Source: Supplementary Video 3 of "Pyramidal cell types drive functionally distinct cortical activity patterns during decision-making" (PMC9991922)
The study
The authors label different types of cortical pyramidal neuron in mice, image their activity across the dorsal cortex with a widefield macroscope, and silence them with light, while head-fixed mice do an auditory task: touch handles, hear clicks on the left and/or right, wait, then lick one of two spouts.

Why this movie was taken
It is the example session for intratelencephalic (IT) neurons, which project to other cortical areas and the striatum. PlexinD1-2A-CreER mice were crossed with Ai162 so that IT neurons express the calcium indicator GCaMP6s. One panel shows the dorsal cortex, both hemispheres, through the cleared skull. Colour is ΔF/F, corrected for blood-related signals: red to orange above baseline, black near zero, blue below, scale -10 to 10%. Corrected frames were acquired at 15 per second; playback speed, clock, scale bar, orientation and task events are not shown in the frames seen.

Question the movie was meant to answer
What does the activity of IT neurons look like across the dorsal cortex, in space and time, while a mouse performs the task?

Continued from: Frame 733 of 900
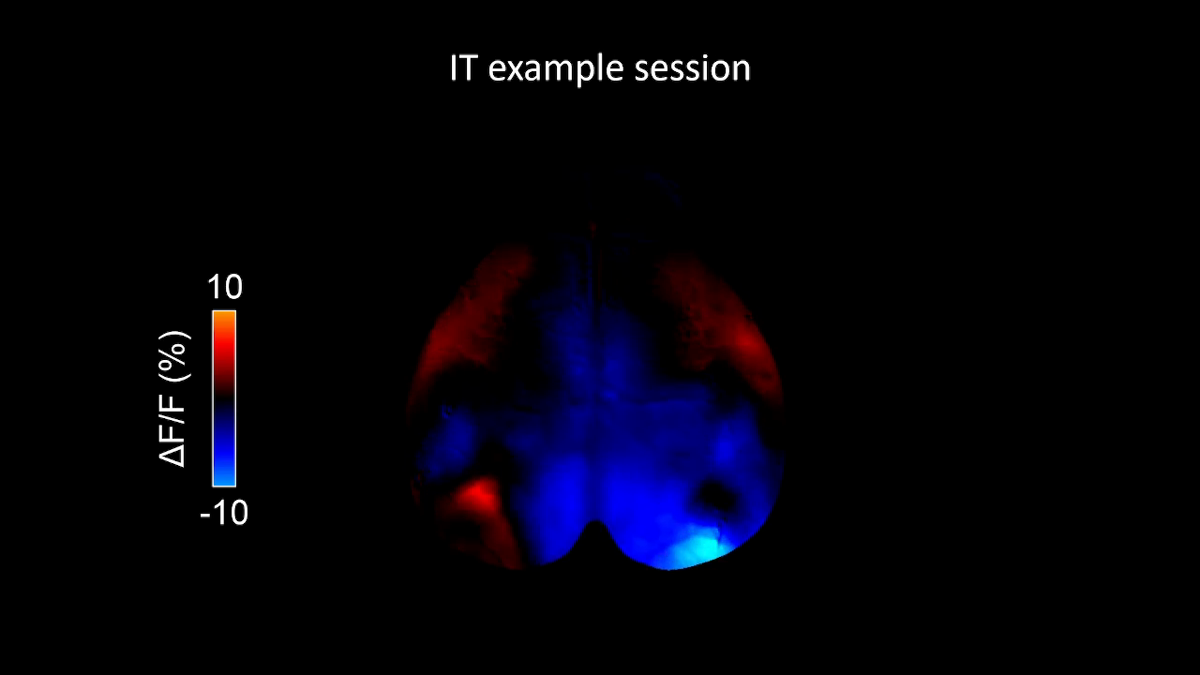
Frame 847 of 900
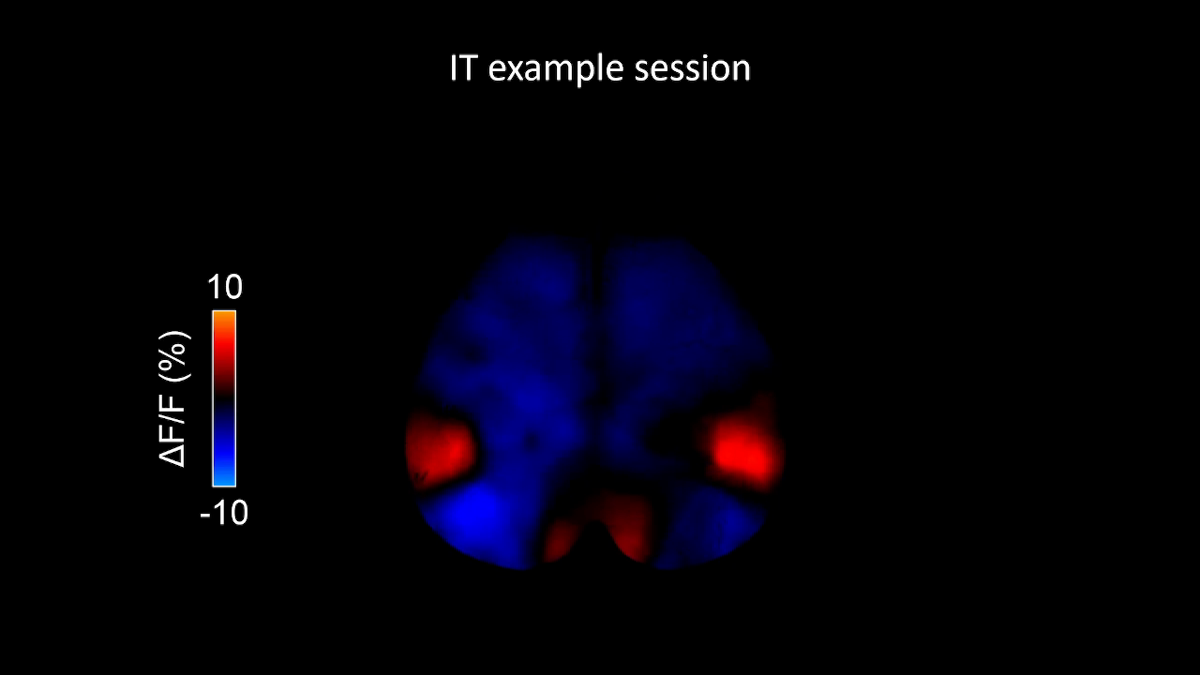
The IT population leaves its sensorimotor state and settles into paired lateral activity, probably auditory and temporal, with retrosplenial cortex joining intermittently. The orofacial bands largely fade by frame 771, as licking or whisking ending would produce. One hemisphere's lateral activity persists and shifts back toward the probable auditory region; a compact opposite patch appears faintly by 797 and clearly by 809. Both weaken around 827 and are strong by 847, at about 5%. Clicks are a plausible drive, and unequal left and right clicks could explain the uneven onset. Frontal cortex drops mildly below baseline, as before licking might begin, though arousal remains possible.

Visual activity vanishes on its original side by about frame 752, while the lateral bands continue, then flares opposite by 771, reaching about 8% near 781, and gives way to a bilateral low by 828. Visual IT cells in the two hemispheres are therefore driven at different times here.

Retrosplenial cortex first shows a trace on one side near 797, exceeds baseline weakly on both sides around 821 to 827, lapses near 829 to 833, and returns more strongly by 847. It thus joins after the lateral patches and flickers while they persist. It led them around frames 373 to 387, so the order is not fixed and the recurring combination probably involves partly separate drives.

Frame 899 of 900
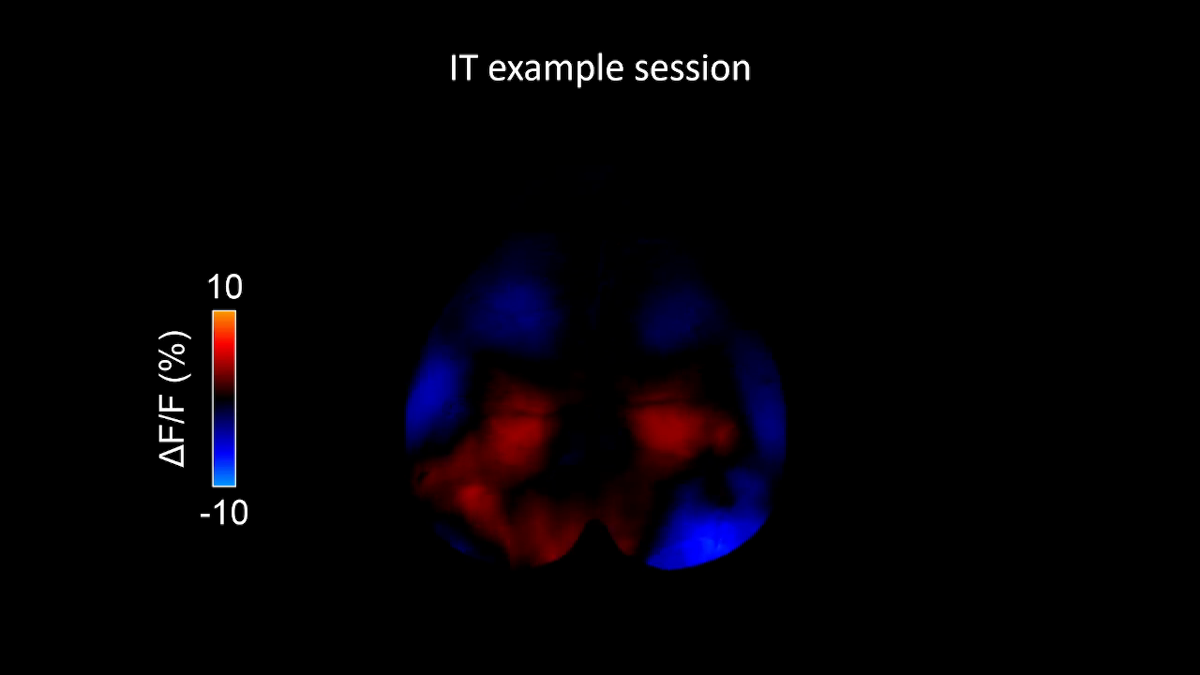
The IT population repeats a sequence seen around frames 455 to 474: lateral, probably auditory-temporal, activity and then retrosplenial activity give way to a broad parietal-somatosensory surge. Retrosplenial cortex strengthens on both sides by frame 856, while parietal cortex joins first in one hemisphere. By 864 activity spans both hemispheres, with frontal cortex only near or slightly above baseline. This order would fit clicks followed by movement or arousal, with IT axons perhaps linking the areas, but no marker shows either.

The surge then withdraws unevenly. Retrosplenial cortex falls to or below baseline by 882 and the lateral patches fade, while paired medial somatosensory-parietal cores outlast them, probably through continuing limb or postural drive. Frontal and lateral somatosensory cortex dip below baseline, so licking is not indicated.

By 899 posterior cortex is active again, with retrosplenial and medial visual cortex rising mainly in the hemisphere whose visual cortex was lowest at 847, as opposite visual cortex sinks deeply. This reversal again shows that visual imbalance is not fixed; faint vessel lines across the cores suggest only slight motion.

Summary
IT neurons link cortical areas within and between hemispheres and reach the striatum; GCaMP6s reports their pooled activity with a slow tail. The movie joins three stretches of activity, at frames 1–335, 336–711 and 712–900; the whole cortex switches at both joins, and the companion movies have similar switches. In the first, posterolateral visual and lateral cortex were active and frontal-sensorimotor cortex low (frame 1), then a medial parietal-retrosplenial-frontal axis was recruited (142, 199). A sensorimotor surge began near 235 and became nearly cortex-wide by 333, with saturated, probably limb-related cores. The second opened in a general low. Probable auditory-temporal activity grew to 455, followed by parietal-somatosensory activation at 474. A second surge built from about 590, was largest near 619 in one hemisphere and 635 in the other, and by 677 had withdrawn to frontal cortex and one core. In the third, sensorimotor activity faded; lateral, then retrosplenial and parietal activity followed (809–864), leaving paired somatosensory-parietal cores by 899. Sound, touch, movement and arousal are plausible drives, but none was shown.

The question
The movie answers this partly. In space, IT activity is widespread but structured. Mirror areas of the two hemispheres usually rise and fall together, yet one side can lead or differ strongly (601, 677), and posterolateral visual cortex loses its pairing in the third stretch. In time, areas swing from below -10% to above 10% ΔF/F, sometimes by 9% within 16 frames (233–249). The order is not fixed, but lateral activity is followed by a parietal-somatosensory response in each stretch (85–135, 455–474, 847–864). Nearly every area averages within 1% of zero over the movie, so below baseline mostly means less active than usual. The link to the task is not answered, because clicks, touch, waiting and licking are unmarked. In a similar task, forelimb somatosensory cortex responds in both hemispheres to grabbing the handle, before the clicks (PMC7179949). The joins, repeated frames, unknown playback, saturation and vascular signal (midline, 333) limit timing. One session cannot show what is specific to IT neurons. A companion movie that rebuilds this session from PT components recovers about nine tenths of the somatosensory and retrosplenial signal but less of the visual signal and, in one hemisphere, only about half of the lateral patch, which hints that those patterns are less shared with PT neurons.

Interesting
Retrosplenial IT activity is only loosely tied to adjoining parietal cortex and most visual cortex. It rises while sensorimotor cortex is low (373, 525), fades during the second surge (605–655), and flickers while visual cortex stays active (512–569). Yet it tends to rise and fall with the more distant lateral, probably auditory, patches in all three stretches, and it joins parietal activity at 461–469 and 857–863. It may track internal state or a listening, waiting phase. Confidence is moderate; pupil and body video with regression across many trials could test it.

The hemispheres develop mismatched sensorimotor cores (619), fading at different times (619–677). This may reflect different body parts contacting or moving the handles. The mismatch is clear, the cause uncertain; limb tracking, somatotopic mapping and silencing one hemisphere could separate sensory drive from callosal spread.

After the second surge, parietal and somatosensory cortex fall below baseline while frontal activity lingers (662–711). This could be local inhibition, reduced input, a return to a normal low, or residual blood signal. Confidence in reduced firing is modest; electrophysiology or two-photon imaging of IT cells and interneurons, with GFP controls for blood artefact, would distinguish these.

